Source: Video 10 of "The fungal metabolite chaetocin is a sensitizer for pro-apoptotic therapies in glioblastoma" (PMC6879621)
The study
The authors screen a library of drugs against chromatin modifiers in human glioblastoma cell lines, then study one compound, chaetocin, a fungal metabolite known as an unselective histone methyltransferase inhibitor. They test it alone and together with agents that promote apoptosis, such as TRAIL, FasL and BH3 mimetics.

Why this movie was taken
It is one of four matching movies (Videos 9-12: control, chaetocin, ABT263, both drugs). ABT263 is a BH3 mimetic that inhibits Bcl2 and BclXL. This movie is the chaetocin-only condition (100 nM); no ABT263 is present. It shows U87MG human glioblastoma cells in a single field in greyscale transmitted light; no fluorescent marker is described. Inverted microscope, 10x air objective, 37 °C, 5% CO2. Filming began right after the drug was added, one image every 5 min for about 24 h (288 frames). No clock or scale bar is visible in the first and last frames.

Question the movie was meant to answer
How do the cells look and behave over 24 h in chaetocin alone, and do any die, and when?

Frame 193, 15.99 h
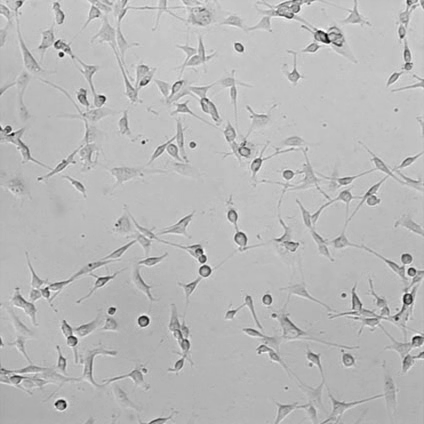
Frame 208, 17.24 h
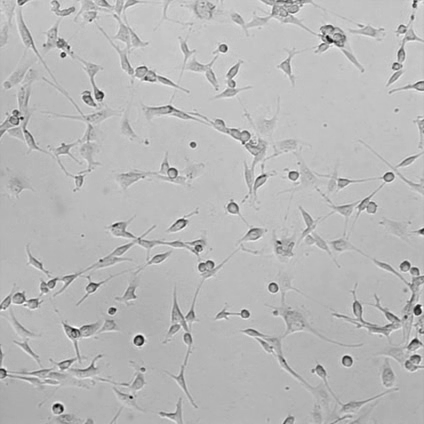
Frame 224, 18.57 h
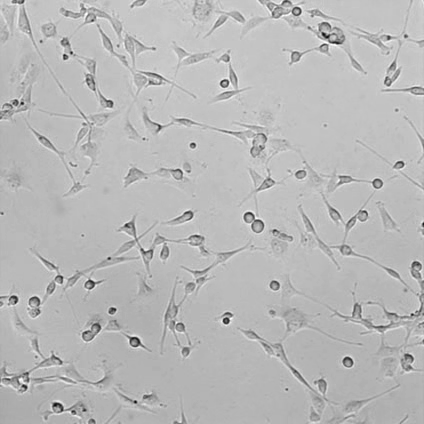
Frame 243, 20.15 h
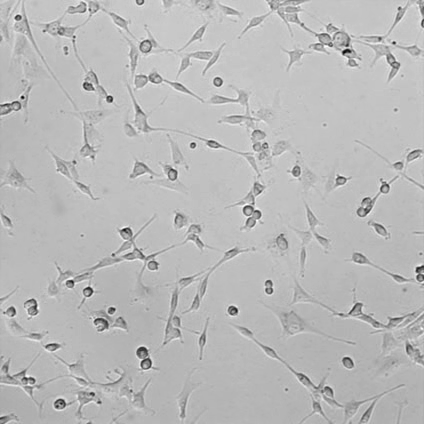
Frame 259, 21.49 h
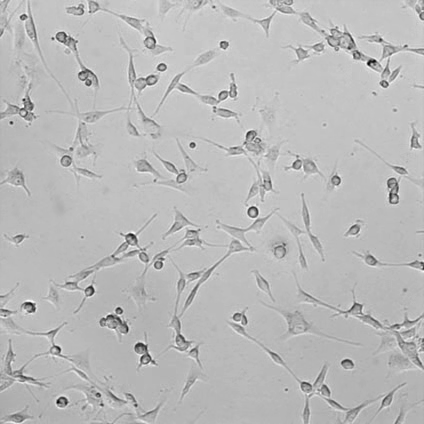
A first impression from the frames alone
About 3.5 h of rounding precedes a violent cleavage whose furrow then regresses. Seen: a tailed cell becomes a sphere by about 15.5-15.7 h and stays smooth in nearly the same place at every sampled time until about 19.1 h. It then lobes and blebs, is a doublet at 20.15 h, loses the cleft by 20.4 h as a kidney-shaped body, and extends as one spindle by about 21.2 h. The notes treat the rounding and the failed division separately; the sheets suggest one cell. Other divisions here took about 1-1.5 h from rounding to cleavage. Inference: if the whole rounding was mitosis, a delayed mitosis ended in failed cytokinesis and probably left one cell with two nuclei. Known: chromatin bridges and poor segregation can cause both delay and furrow regression, and histone methylation helps organise pericentromeric heterochromatin.

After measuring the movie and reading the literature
Slow division that only looked like it failed
One drug-treated brain tumour cell stayed round for about 3.6 hours, divided with violent blebbing and seemed to merge back into one cell, but two joined bodies reappeared later, and untreated cells also bleb and merge for a while, so neither a failed division nor a drug effect is shown.

What cannot be settled first: these movies carry no nuclear or membrane marker, so binucleation, chromatin bridges and abscission are untested, and the number of divisions per field is too small to test a drug effect.

The first reader proposed that one chaetocin-treated U87MG cell spent about 3.5 h rounded, cleaved violently, and then lost its furrow to become one, probably binucleate, cell. Followed frame by frame, the first half holds for this one cell. It is a tailed spindle at frame 187, a sphere at 188, and two lobes at 231: 215 minutes. No splice lies at either transition. Blebbing, doublet, kidney shape and a single-looking spindle follow.

The second half is not supported. The reader's window ended at 256. From 262 the spindle lengthens and shows two bodies in tandem, with a waist by 265-268 that is still there at 288, 3-4 px wide in the clearest frames. No other cell arrives beforehand. The likely reading is that the daughters pressed together under one outline and then slid apart. Against this, no cleft is visible at 251-261, the double peak is weak in some frames, and the bodies never fully part. A binucleate dumbbell is less likely but not excluded.

Untreated cells do parts of the same thing. In control Video 9, cell #41 cleaves, becomes a bean and one outline, then separates; a neighbouring doublet becomes one oval. Blebbing cleavage occurs in both controls. No other opened movie shows the full sequence (0 of 3), and the second chaetocin movie gave no clear division to test.

On timing, the count is mixed. Of 5 clear divisions in this movie, 4 took about 45-90 min and this one 215; of 6 in control Video 9, the longest took 125 min. So no counted control division matched 215 min. Another control cell was round about 225 min before violent blebbing, but showed no clear cleft. Some of the 3.6 h may be non-mitotic rounding, common in these fields.

The source paper uses the movies to count cells and reports more G2/M DNA content in U87MG, 20% to 29%; no mitotic timing or cytokinesis failure was found. The nearest opened paper for the shape change describes spheroid daughters becoming one round cell.

Verdict: one long rounding and blebbing division is real; furrow regression, its link to delay, and a role for chaetocin are not shown. Low interest.

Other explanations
1) Furrow regression leaving one binucleate cell that later takes a dumbbell shape (about 17-20%). For: cleft gone at 244-261, bodies still joined at 288. Against: 3-4 px neck and two tapered bodies.
2) A second, unrelated cell joined (<3%). Against: none enters the crop.
3) Sphere identity switched (<3%). For: 8 px step at 187->188. Against: the spindle vanishes and the sphere appears in the same step; abrupt rounding is seen in other cells.
4) Part of the 3.6 h is non-mitotic rounding before a normal mitosis (about 30%; compatible with the best reading). Many cells in treated and control movies stay round for hours without dividing. Not separable in transmitted light.
5) Chaetocin caused the delay (about 15%). For: no counted control division reached 215 min (0 of 6), and U87MG G2/M rises by flow. Against: 4 of 5 divisions in the same chaetocin movie took 45-90 min; control #58 took 125 min and control #54 was round about 225 min. The sample is one cell.

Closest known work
Nearest opened paper for the shape change: PMC5438690 (passages): in tumour spheroids, daughters after anaphase rotate and become one round cell, read as cytokinesis failure. Same: two bodies become one outline. Differs: here two bodies come back.
PMC6879621 (source; passages and figures): same cells and drug, G2/M rise by flow; no mitotic timing found.
PMC8578663 (passages): chaetocin raises G2/M in colorectal cancer cells by flow; no live division timing in what was read.
PMC8306299 (passages): time from round-up to segregation by time-lapse in U251, abnormal mitoses in U251 and U87, with an M2 agonist, not chaetocin.
PMC10113154 (abstract opening only): H3K9me3 loss alters mitotic chromosome compaction; not chaetocin.
Left as new: only one uncontrolled long rounding in chaetocin, which is not enough for a claim.

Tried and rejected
First segmentation tracker jumped to neighbours; replaced. After 276 that one merges with a neighbour, so late frames rest on images and clipped width profiles. Sphere-duration statistics were rejected as a test of drug effect: the template tracker finds the target and clear divisions but also many non-dividing and dead cells, and few tracks in Video 13. Tracks of 24+ frames: main 13, Video 9 15, Video 13 1, Video 14 8; these are not mitosis counts. A manual count of clear divisions was added; ambiguous tracks (main #16, 18, 21, 45, 48, 54; control #46, whose rounding onset is unclear) were left out. Control #54 as a failed division was not kept: a neighbour moves in and its end state is unclear.

